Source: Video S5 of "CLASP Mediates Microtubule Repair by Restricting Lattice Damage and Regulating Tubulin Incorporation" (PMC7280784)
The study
The authors use purified proteins, with no cells, to test how CLASP2α affects microtubules whose lattice has been damaged, by laser, by removal of a stabilising drug or by mechanical stress.

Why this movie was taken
It is the mechanical stress test. Dynamic microtubules were grown without CLASP2α from stabilised seeds fixed to micropatterned lines on glass in a microfluidic device (bovine brain tubulin, 35°C). Fluid flow at right angles to the lines was applied for 10 s, then stopped for 10 s, for 6 cycles. Left panel: tubulin alone, in grey. Right panel: flow mix with 30 nM GFP-CLASP2α; tubulin magenta, CLASP2α green, overlap white. The right panel is black in the last frame. TIRF microscopy; stated interval 0.3 s, although the printed clock (0 to 134.1 s over 226 frames) averages about 0.6 s per frame. Printed scale bar 2 µm (the caption says 3 µm).

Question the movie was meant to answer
How does a microtubule's shape respond to each flow cycle, does the response change over cycles, and does it differ with CLASP2α?

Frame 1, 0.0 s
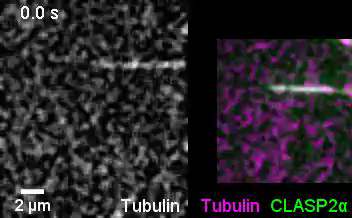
The system is a microtubule stripped to its essentials: a hollow tube of αβ-tubulin, anchored at one end by a stabilised seed and free at the other. GTP-tubulin adds at the free tip, GTP is hydrolysed behind it, and the GDP lattice is kept from depolymerising mainly by the tip's cap. The tube is stiff, so cross-flow should bend it like a cantilever and it should spring back when drag stops. In earlier work, repeated bending by cross-flow sped up the loss and replacement of tubulin in the lattice (cited in PMC13159159), and bent microtubules can soften. CLASPs bind microtubules and, through TOG-like domains, suppress catastrophe and promote rescue. Whether those domains also bind free tubulin is disputed: those of CLASP2 did not in one study (PMC6035287), although other work reports that CLASPs bind it. The test here is whether CLASP2α also changes how a lattice withstands bending.

Both microtubules now lie nearly straight, with no visible deflection. Each appears to run from the panel's edge, where the seed probably sits, to a free end 7 to 8 µm away. CLASP2α already overlaps tubulin along much of the lattice, most clearly toward the free end. Because this microtubule grew without CLASP2α, the protein must have bound after growth; whether it marks existing defects or just general lattice affinity cannot be told. The speckle around both is probably largely unpolymerised tubulin plus noise.

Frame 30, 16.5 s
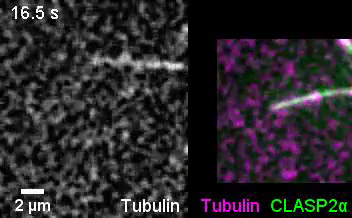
Both microtubules have now taken their first bend, and the one without CLASP2α has recovered elastically. With tubulin alone, drag swings the free end about 2.5 µm downstream between roughly 2 and 6 s and holds it there past 12 s. The lattice is nearly straight by 13.5 s and has since gone slightly past straight, its tip about 0.8 µm upstream, with no obvious break or shortening. Drag alone would bring it back only to straight, so weak backflow or a shifted angle at the anchor probably acts during rest. Any dimer loss is too small to see after one cycle.

The CLASP2α-bound microtubule bends into a smooth arc, as expected for a tube held at one end. It is only slightly deflected at 5 s, is most bent, by about 2.4 µm, near 13 s and has partly recovered now. That lag does not show that CLASP2α slows recoil: these are probably separate recordings whose flow pulses are out of step. Deflections of similar size also give no sign of stiffening yet.

CLASP2α stays on the lattice throughout the bend. Its signal now continues toward the anchored side, through added binding or because flow holds that stretch closer to the glass, within the TIRF field.

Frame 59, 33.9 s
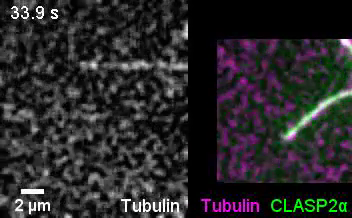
Both microtubules have been through a second loading and still behave as intact elastic tubes. With tubulin alone, the lattice starts to bend near 22.5 s, peaks around 28 s with its tip nearly 4 µm downstream, and is straight again by 33.9 s. The bend is larger than in the first cycle, but the lattice has also grown from about 8 to 9 µm, and a cantilever's deflection under drag rises roughly with the fourth power of its length. Growth can therefore explain the rise without any softening.

The CLASP2α-bound microtubule recoils, tilts about 2 µm upstream, then bends to about 4 µm by 33.9 s. That is well above its first bend of about 2.4 µm, yet its visible length is still 7 µm, so growth cannot explain this rise. Its lattice or anchor may have loosened, or the second flow pulse may have been stronger. Elastic recoil in viscous fluid should not overshoot, so the upstream tilt probably reflects pivoting near the anchor or backflow. Its near-disappearance at 25.5 s is lifting out of the TIRF field, because it returns with similar length and CLASP2α. CLASP2α therefore survives repeated bending but shows no stiffening.

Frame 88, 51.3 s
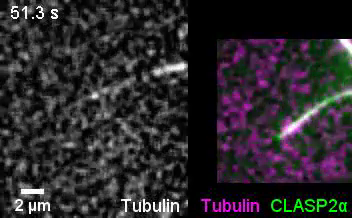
Both lattices have passed through another loading without breaking. With tubulin alone, the microtubule starts to bend near 42 s, its tip swings about 5 µm downstream by 48.3 s, and it is now recoiling. Three cycles of rising deflection (about 2.5, 4, then 5 µm) could come from progressive softening by dimers lost at stressed defects. But the lattice has meanwhile lengthened from about 8 to nearly 10 µm, roughly 1 µm of it in this interval, and drag deflection rises so steeply with length that growth alone would give nearly the same series.

The CLASP2α-bound microtubule recoils between 37 and 40 s, rests tilted upstream until at least 48.3 s, briefly leaving the TIRF field near 44 s, then bends to about 4 µm again. This matches its second bend, so its early rise in compliance has not continued. One filament cannot say whether CLASP2α is the reason, and its length is almost constant. CLASP2α stays along the lattice.

The upstream tilt has now recurred and lasted at least 6 s, so random thermal motion is unlikely; backflow or a shifted resting angle at the anchor fits better. The tubulin-alone microtubule also tilts about 1 µm upstream around 40 s, so the tilt is not specific to CLASP2α.

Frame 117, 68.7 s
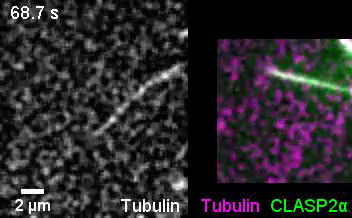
Without CLASP2α, the microtubule bends further under its fourth load, but it is also longer. It recoils to nearly straight by 54.3 s, so it is still elastic, then starts to bend again between 60.3 and 62.7 s. Drag has now carried its tip about 6 µm downstream, continuing the rise from 2.5, 4 and 5 µm. Its lattice is slightly over 10 µm long, against about 8 µm in the first cycle, and that growth could produce most of the rise, leaving room for only modest softening. The gap at 65.7 s is lattice lifting out of the TIRF field, since it is continuous again now.

With CLASP2α, the microtubule stays bent by nearly 4 µm until 57.3 s, as before, straightens by 62.7 s and then tilts upstream by about 1.5 µm. This repeatability fits protection, but its shorter, nearly constant length confounds comparison.

A tubulin aggregate beside the resting tubulin-alone microtubule drifts about 4 µm upstream and somewhat toward the free end between 57.3 and 59.7 s, then turns back 2 µm downstream by 60.3 s, just as the fourth load begins. Fluid there therefore runs backward at nearly 2 µm/s during rest, which explains a slight upstream tilt in this panel.

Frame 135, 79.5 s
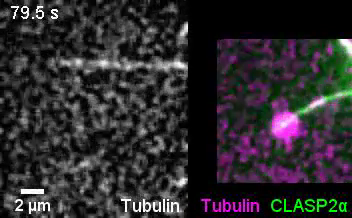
The lattice without CLASP2α stays elastic even after its largest bend. Its tip swings back from about 6 µm to 2 µm between 69.9 and 72.3 s, and it is straight by 74.1 s and remains nearly so, with at most a slight upstream tilt. Softening, if real, has therefore not left a lasting kink. A tube this long should relax in under a second in water, so the seconds-long recoil probably follows a gradually falling flow, not lattice damage.

The CLASP2α-bound microtubule leaves its upstream tilt after 70.5 s and is strongly bent by 74.1 s, curving most near the anchor, where bending moment is greatest. Its tip reaches about 5.4 µm downstream, 1 µm beyond its third bend at almost the same 7.3 µm length, so its response is not constant either: this rise too needs a softer lattice, a looser anchor or stronger flow. It fades at 75.9 s by lifting out of the TIRF field, then returns at unchanged length, still carrying CLASP2α, and is now recoiling. The large tubulin-rich body at its tip is a passing aggregate: at 78.9 s it lies upstream, clear of the lattice, and it moves about 5 µm in 0.6 s to reach the tip.

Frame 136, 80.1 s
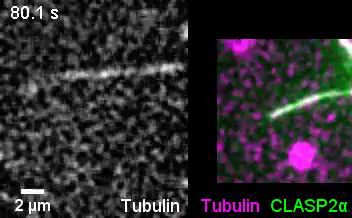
The microtubule without CLASP2α is entering its fifth load. Straight at 79.5 s, it now leans downstream, its visible free end displaced by about 1 µm in 0.6 s. This onset comes close to 20 s after the fourth, so it matches the flow programme. The bend has only begun and says nothing yet about further softening.

The CLASP2α-bound microtubule recoils by a similar amount while staying curved. The tubulin-rich body is no longer on its tip, and a similar body lies about 3 µm farther downstream, probably the same one carried past at roughly 5 µm/s. That supports a passing aggregate and suggests flow is still running here, so the recoil may reflect weakening flow or, if the aggregate had briefly touched the tip, release from its extra drag. The aggregate therefore makes the deflection at 79.5 s a poor measure of stiffness. The exposed end carries both tubulin and CLASP2α, with no sign of breakage or shortening.

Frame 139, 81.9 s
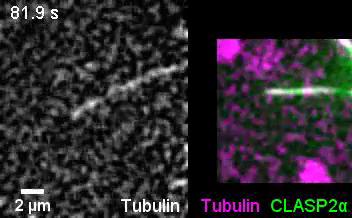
The microtubule without CLASP2α takes up its fifth load quickly but smoothly. Drag carries its tip from about 1 to just over 4 µm downstream in 1.8 s, at a nearly steady pace, and the lattice steepens gradually toward the free end like a cantilever with no kink. It has already passed the first-cycle peak and about matches the second. Flow is probably still building, so further softening cannot be judged until this bend peaks. Its length has not visibly fallen.

The CLASP2α-bound microtubule unloads over the same interval, its tip returning about 2 µm until the lattice is straight. The passing aggregate slows from roughly 2 µm/s almost to rest as this happens, so the recoil most likely tracks dying flow rather than release from the aggregate's drag. CLASP2α stays along a lattice of unchanged length. The tubulin spot now on mid-lattice also spills beyond it and appears only in this frame, so it is probably passing material, not repair.

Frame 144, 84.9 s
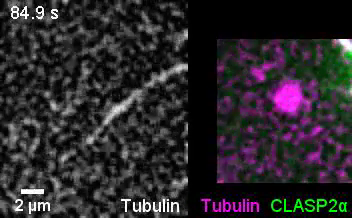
The microtubule without CLASP2α yields further as its fifth load builds. Its tip goes from about 4 to about 6.5 µm downstream, more slowly toward the end. The bend is concentrated toward the anchored side, with a straighter outer lattice, as expected for a cantilever. This slightly exceeds the fourth peak, but the lattice is now about 11 µm long, nearly 1 µm more than then, so growth alone would give at least this increase and no further softening is needed. The dim stretch at 84.3 s was brief lifting.

The CLASP2α-bound microtubule tilts about 1 µm upstream by 84.3 s while tubulin aggregates beside it still creep downstream. That speaks against backflow in this panel; elastic return to a shifted resting angle at the anchor fits better. One aggregate crosses the lattice without visibly dragging it.

By 84.9 s the microtubule has vanished within 0.6 s. Depolymerisation typically takes several seconds or more over this length, so it has probably left the TIRF field again; detachment or breakage remains possible until it returns.

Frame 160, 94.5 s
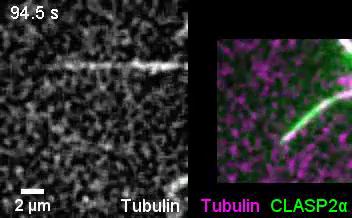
Without CLASP2α, the microtubule bends further and still recovers. Drag carries its tip to about 7 µm downstream by 86.7 to 87.9 s, slightly beyond the fourth peak. It recoils slowly at first, then quickly, from over 5 to under 2 µm between 89.7 and 91.5 s, and is straight by 94.5 s without a lasting kink. Its resting length is now 11 to 12 µm, about 3 µm more than at the start. Deflection under drag rises roughly with the fourth power of length while bends are small, so this growth accounts for most of the rise over five cycles.

The CLASP2α-bound microtubule returns by 86.7 s at unchanged length, ruling out breakage and detachment. It rests tilted 1 to 1.5 µm upstream while an aggregate beside it creeps slowly downstream, favouring a shifted anchor angle over backflow. Its fifth load begins between 89.7 and 91.5 s and has reached about 4 µm, within its earlier range but perhaps not yet peaked. CLASP2α stays along the lattice; its steadier response since the second cycle fits protection or simply its nearly constant length.

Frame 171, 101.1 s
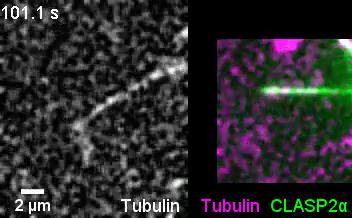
Without CLASP2α, the microtubule takes up its sixth load quickly. It first tilts about 1.2 µm upstream at 97.5 s, as it did before earlier loads, probably through backflow or a shifted anchor angle. Its tip is then about 2 µm downstream at 99.3 s, over 4 µm at 100.5 s and about 5 µm now, with the load still early and most curvature toward the anchored side. A sharply turned stretch about 3 µm long now extends from the free end. It was absent 0.6 s ago, and a microtubule cannot grow 3 µm in that time, so it is probably a drifting filament or other passing tubulin touching the tip rather than a hinge at a weak spot. The microtubule itself still measures about 11 to 12 µm.

The CLASP2α-bound microtubule peaks near 5 µm at 95.7 to 96.3 s, close to its fourth bend. It leaves the TIRF field, then returns by 98.7 s still bent and is straight by 101.1 s, with no kink, at nearly unchanged length and still carrying CLASP2α. That fits protection, but its shorter length still confounds comparison.

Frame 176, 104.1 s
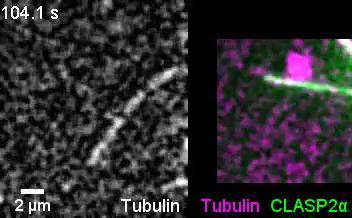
The microtubule without CLASP2α continues to yield under its sixth load as a continuous elastic tube. The sharply turned stretch at its end vanishes within 0.6 s, confirming that it was not part of the lattice, and leaves a smooth filament about 12 µm long. Its tip moves from about 6 to 8 µm downstream, already beyond the fifth peak, with most curvature toward the anchored side, as in a cantilever. The lattice is about 1 µm longer than in the fifth load, so growth alone could give this increase, and any further softening is hard to separate from it.

The CLASP2α-bound microtubule tilts about 1 µm upstream while a large tubulin aggregate drifts about 2 µm downstream beside it, again favouring a shifted resting angle over backflow. It disappears for two frames, then returns at similar length with CLASP2α still bound, so it probably left the TIRF field rather than depolymerising. The aggregate now adjoins the lattice without visibly bending it.

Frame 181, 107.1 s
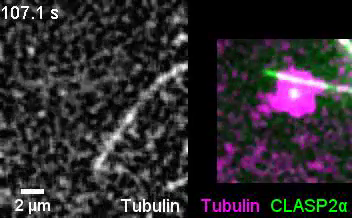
Without CLASP2α, the microtubule reaches its largest bend so far and settles near a balance between drag and elastic resistance. Its tip gains only about 0.5 µm after 104.1 s, to between 8.5 and 9 µm downstream, against about 7 µm in the fifth load. The lattice remains continuous and about 12 µm long, curved toward its anchor and nearly straight farther out. It is nearly a tenth longer than in the fifth load, enough by itself for an increase of this size, so further softening is possible but not needed.

The CLASP2α-bound microtubule stays unloaded and shifts slightly upstream, by about 0.5 µm at the tip, while the tubulin aggregate crosses it and moves about 2 µm downstream. The lattice neither follows the aggregate nor kinks, so any attachment is weak or absent. The aggregate's sudden apparent enlargement at 105.9 s probably reflects settling deeper into the TIRF field, because polymerisation would not spread so fast. Its core carries both signals, so aggregates may hold some CLASP2α, although channel bleed-through is possible.

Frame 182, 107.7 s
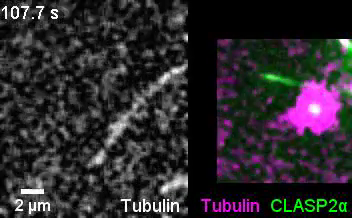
Without CLASP2α, the microtubule stays near its largest bend. Its tip remains close to 8.5 µm downstream, and the small return since the last frame is too slight to count as recoil. This plateau fits steady drag balanced by lattice elasticity, with no visible break.

The CLASP2α-bound microtubule remains unloaded: its free end barely moves while the tubulin aggregate travels about 2 µm toward the anchor and just over 1 µm downstream in 0.6 s. The aggregate is clearly not carrying the outer lattice with it. Its sudden run after seconds of slow drift suggests that flow is switching on again. Aggregates in earlier pulses here also ran diagonally, downstream and toward the anchor, so local flow is probably oblique and pushes along the microtubule as well as across it.

The outer lattice shows CLASP2α, dimmer than before, but almost no tubulin. Tubulin signal is suppressed in a dark rim around the very bright aggregate, and both signals weaken together, so poor detection and lifting explain this better than tubulin loss. CLASP2α is also lost where the aggregate adjoins the lattice, so continuity there must await clearer frames.

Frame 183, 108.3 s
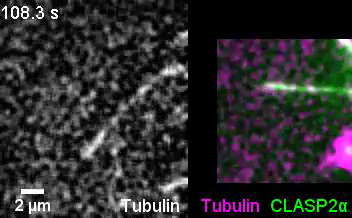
Without CLASP2α, the microtubule is probably starting to recoil from its sixth load. Its tip moves almost 1 µm back upstream, to about 7.5 µm of deflection, extending the slight return seen at 107.7 s. This comes about 10 s after the bend began, so flow is probably falling as programmed. The lattice remains continuous and curved toward its anchor, without a kink, so even its largest bend still looks elastic.

The CLASP2α-bound microtubule is now visible as one unbroken lattice to the anchored side, which settles the continuity question: the aggregate did not sever it. Its tip swings nearly 1 µm downstream, reducing the upstream tilt, while the aggregate speeds up and moves away over 4 µm, downstream and toward the anchor, in 0.6 s. Both probably mark the start of its sixth load. Tubulin again overlaps CLASP2α on the outer lattice, far too fast for repair, so lattice tubulin had merely been poorly detected beside the aggregate.

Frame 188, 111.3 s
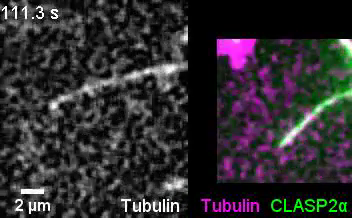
Without CLASP2α, the microtubule springs back from its deepest bend, so even its sixth load leaves it elastic. Its tip returns steadily from about 7.5 to 3.5 µm of deflection by 110.7 s, at nearly 2 µm/s, then pauses. Flow is probably dying away gradually, since the tube itself should relax faster. Its visible length stays near 12 µm and no kink appears, but full recovery remains to be seen.

The CLASP2α-bound microtubule takes up its sixth load. Its tip swings from slightly upstream to nearly 5 µm downstream, fastest between 108.9 and 109.5 s, then more slowly as lattice resistance approaches drag. It curves mainly toward the anchor, keeps about 8 µm of visible length and carries CLASP2α throughout. It is already near its fifth peak and may bend further, so neither stiffening nor softening is evident. The large aggregate has left and different ones now appear for single frames, too fast to follow, as expected with flow running.

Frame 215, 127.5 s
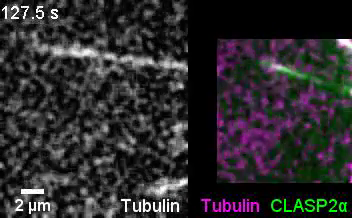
Without CLASP2α, the microtubule recovers fully from its deepest bend, so the larger deflections leave no lasting kink. It is nearly straight by 114.3 s, then tilts upstream, gradually reaching about 1.4 µm. No seventh load appears, as expected after six cycles. A small tubulin aggregate crosses from the downstream to the upstream side between 124.5 and 126.3 s at roughly 6 µm/s, so fluid now runs backward past this microtubule and probably pushes it. The lattice measures 12 to 13 µm against 8 µm at the start, enough growth to explain most of the rising deflection.

The CLASP2α-bound microtubule partly recoils at 114.3 s despite a tubulin aggregate at its tip, probably because flow wavered, then bends to about 5.6 µm at 116.7 s, about the same as its fourth bend. It is straight again by about 122 s and now tilts about 2.5 µm upstream, still about 8 µm long. Its two disappearances are therefore departures from the TIRF field. CLASP2α remains bound, though dimmer, probably from lifting. Its deflection has more than doubled since the first cycle, from 2.4 µm, with only about a tenth more length, so unlike the other filament's rise this one is not explained by growth. Nearly all of it came by the fourth cycle.

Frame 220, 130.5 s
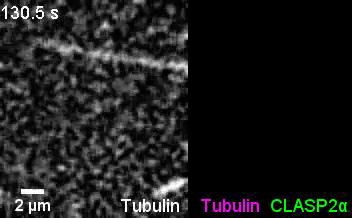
Both microtubules stay unloaded after their sixth cycle and pivot slowly upstream, still without a kink. With tubulin alone, the tip's upstream tilt grows from about 1.4 to just over 2 µm. Its lattice shows gaps in several frames but is continuous again by 130.5 s at about 13 µm, so the gaps were probably lifting or weak detection rather than breaks.

The CLASP2α-bound microtubule tilts from about 2.5 to about 3 µm by 129.9 s. Its CLASP2α signal brightens along the whole lattice within 0.6 s, dims toward the anchor at 129.3 s and partly returns, which fits movement in the TIRF field better than unbinding. A large tubulin aggregate enters on the downstream side from near the anchor, advancing about 2 µm toward the free end and up to 1 µm upstream. That is the reverse of the diagonal path aggregates took while flow was on, so weak backflow probably contributes to the tilt here too, although only the body's edge is in view.

The CLASP2α recording then ends; the blank panel does not mean the microtubule was lost.

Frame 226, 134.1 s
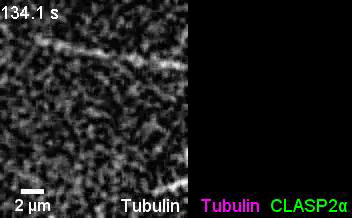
The microtubule without CLASP2α stays at rest, and its slow upstream pivot has essentially stopped. Its free end holds about 2.3 µm upstream over these 3.6 s, with a nearly straight lattice and no kink. That plateau fits a shifted resting angle at the anchor, or drag from a steady weak backflow; it does not separate them. Gaps open and close at different places along the lattice between frames, so they are probably lifting or weak detection, not breaks. Its dim tip appears to shift by about 1.5 µm but ends at the same length, near 13 µm, so neither net growth nor shortening is evident over so short a time.

This microtubule therefore bent further in each of six cycles, to nearly 9 µm, yet stayed elastic. The CLASP2α-bound one, no longer shown, bent about 2.4 µm at first and then 4 to 5.6 µm. At face value that fits CLASP2α limiting softening. But the filament without CLASP2α also grew by about 5 µm, which explains most of its rise, whereas the CLASP2α-bound one yielded more at nearly constant length. This pair therefore cannot show protection, and no dimer loss or repair was directly visible.

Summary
A microtubule is an elastic tube of tubulin dimers. Held at its seed, it bends like a cantilever until elastic resistance balances drag, and springs back as flow falls. Without CLASP2α, the microtubule bent further in each of six cycles. Its tip went about 2.5 µm downstream at 6–12 s, nearly 4 µm at 28 s, 5 µm at 48.3 s, 6 µm at 68.7 s, 7 µm at 87 s and nearly 9 µm at 107 s. It straightened each time without a visible kink or break, often tilting slightly upstream, and rested tilted about 2.3 µm upstream at 134.1 s. Meanwhile it grew steadily at about 2.3 µm/min, from about 8 to 13 µm.

The CLASP2α-bound microtubule grew only from about 7 to 7.7 µm. Its six bends were about 2.4, 4, 4.4, 5.4, 5.3 and 5.6 µm, the last at 116.7 s, and it too recovered. CLASP2α remained bound; disappearances were temporary departures from the TIRF field. The two panels' cycles were out of step.

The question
The movie answers partly. It clearly shows reversible bending: without CLASP2α, the microtubule is straight at 79.5 and 94.5 s, strongly bent at 108.3 s and unkinked at 134.1 s. The response changes over cycles: deflection rises about 3.5-fold without CLASP2α, and with it from 2.4 to 4 µm between the first two bends, then only to about 5.6 µm. At face value, the flatter later series fits softening that CLASP2α limits.

Length changes that reading. Small deflections scale roughly with length to the fourth power. Treated as a cantilever with its growth included, the microtubule without CLASP2α became only about 1.3 to 1.5 times more compliant over six cycles. The CLASP2α-bound one became at least twice as compliant, almost all between the first and fourth bends, while its length hardly changed. Stronger later flow, a loosening anchor or true softening could cause that. So this pair does not by itself show protection; many filaments with length fitted are needed. No dimer loss or repair was visible. The scale-bar discrepancy changes micrometre values, not these ratios.

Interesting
1. The microtubule without CLASP2α gained about 5 µm, whereas the CLASP2α-bound one gained less than 1 µm, roughly a six-fold difference in growth rate. In other work 30 nM CLASP2α slowed growth only about 1.4-fold (PMC6035287), so a pause, a different microtubule end or less active tubulin probably contributes. A neighbouring microtubule beside the one without CLASP2α also lengthened into view after about 40 s, so growth there was general. I am confident of the difference in these two filaments, not of its cause. Test: measure growth of many filaments at matched tubulin and several CLASP2α doses, with plus and minus ends identified.

2. CLASP2α signal on the lattice rose by about a third, mostly in the first half minute, while tubulin signal did not rise. CLASP2α haze near the anchor rose by about half over the movie. Slow binding after flow-in explains both; new binding sites exposed by bending could add to the first. My confidence in that second cause is low. Test: compare bent and unbent filaments, and add differently labelled tubulin to detect incorporation.

3. Flow was not simply on, off and perpendicular. Beside the CLASP2α-bound microtubule, aggregates ran diagonally, downstream and toward the anchor, at 53.1–53.7, 78.9–80.1 and 107.1–108.3 s. Beside the other, they ran backward during rest at 57.3–59.7 and 124.5–126.3 s. Backflow therefore probably causes part of the upstream tilt, although at 82–89 s the CLASP2α-bound lattice tilted upstream while an aggregate still drifted downstream, so a shifted anchor angle contributes too. Test: track beads at lattice height through each cycle and image the seed.

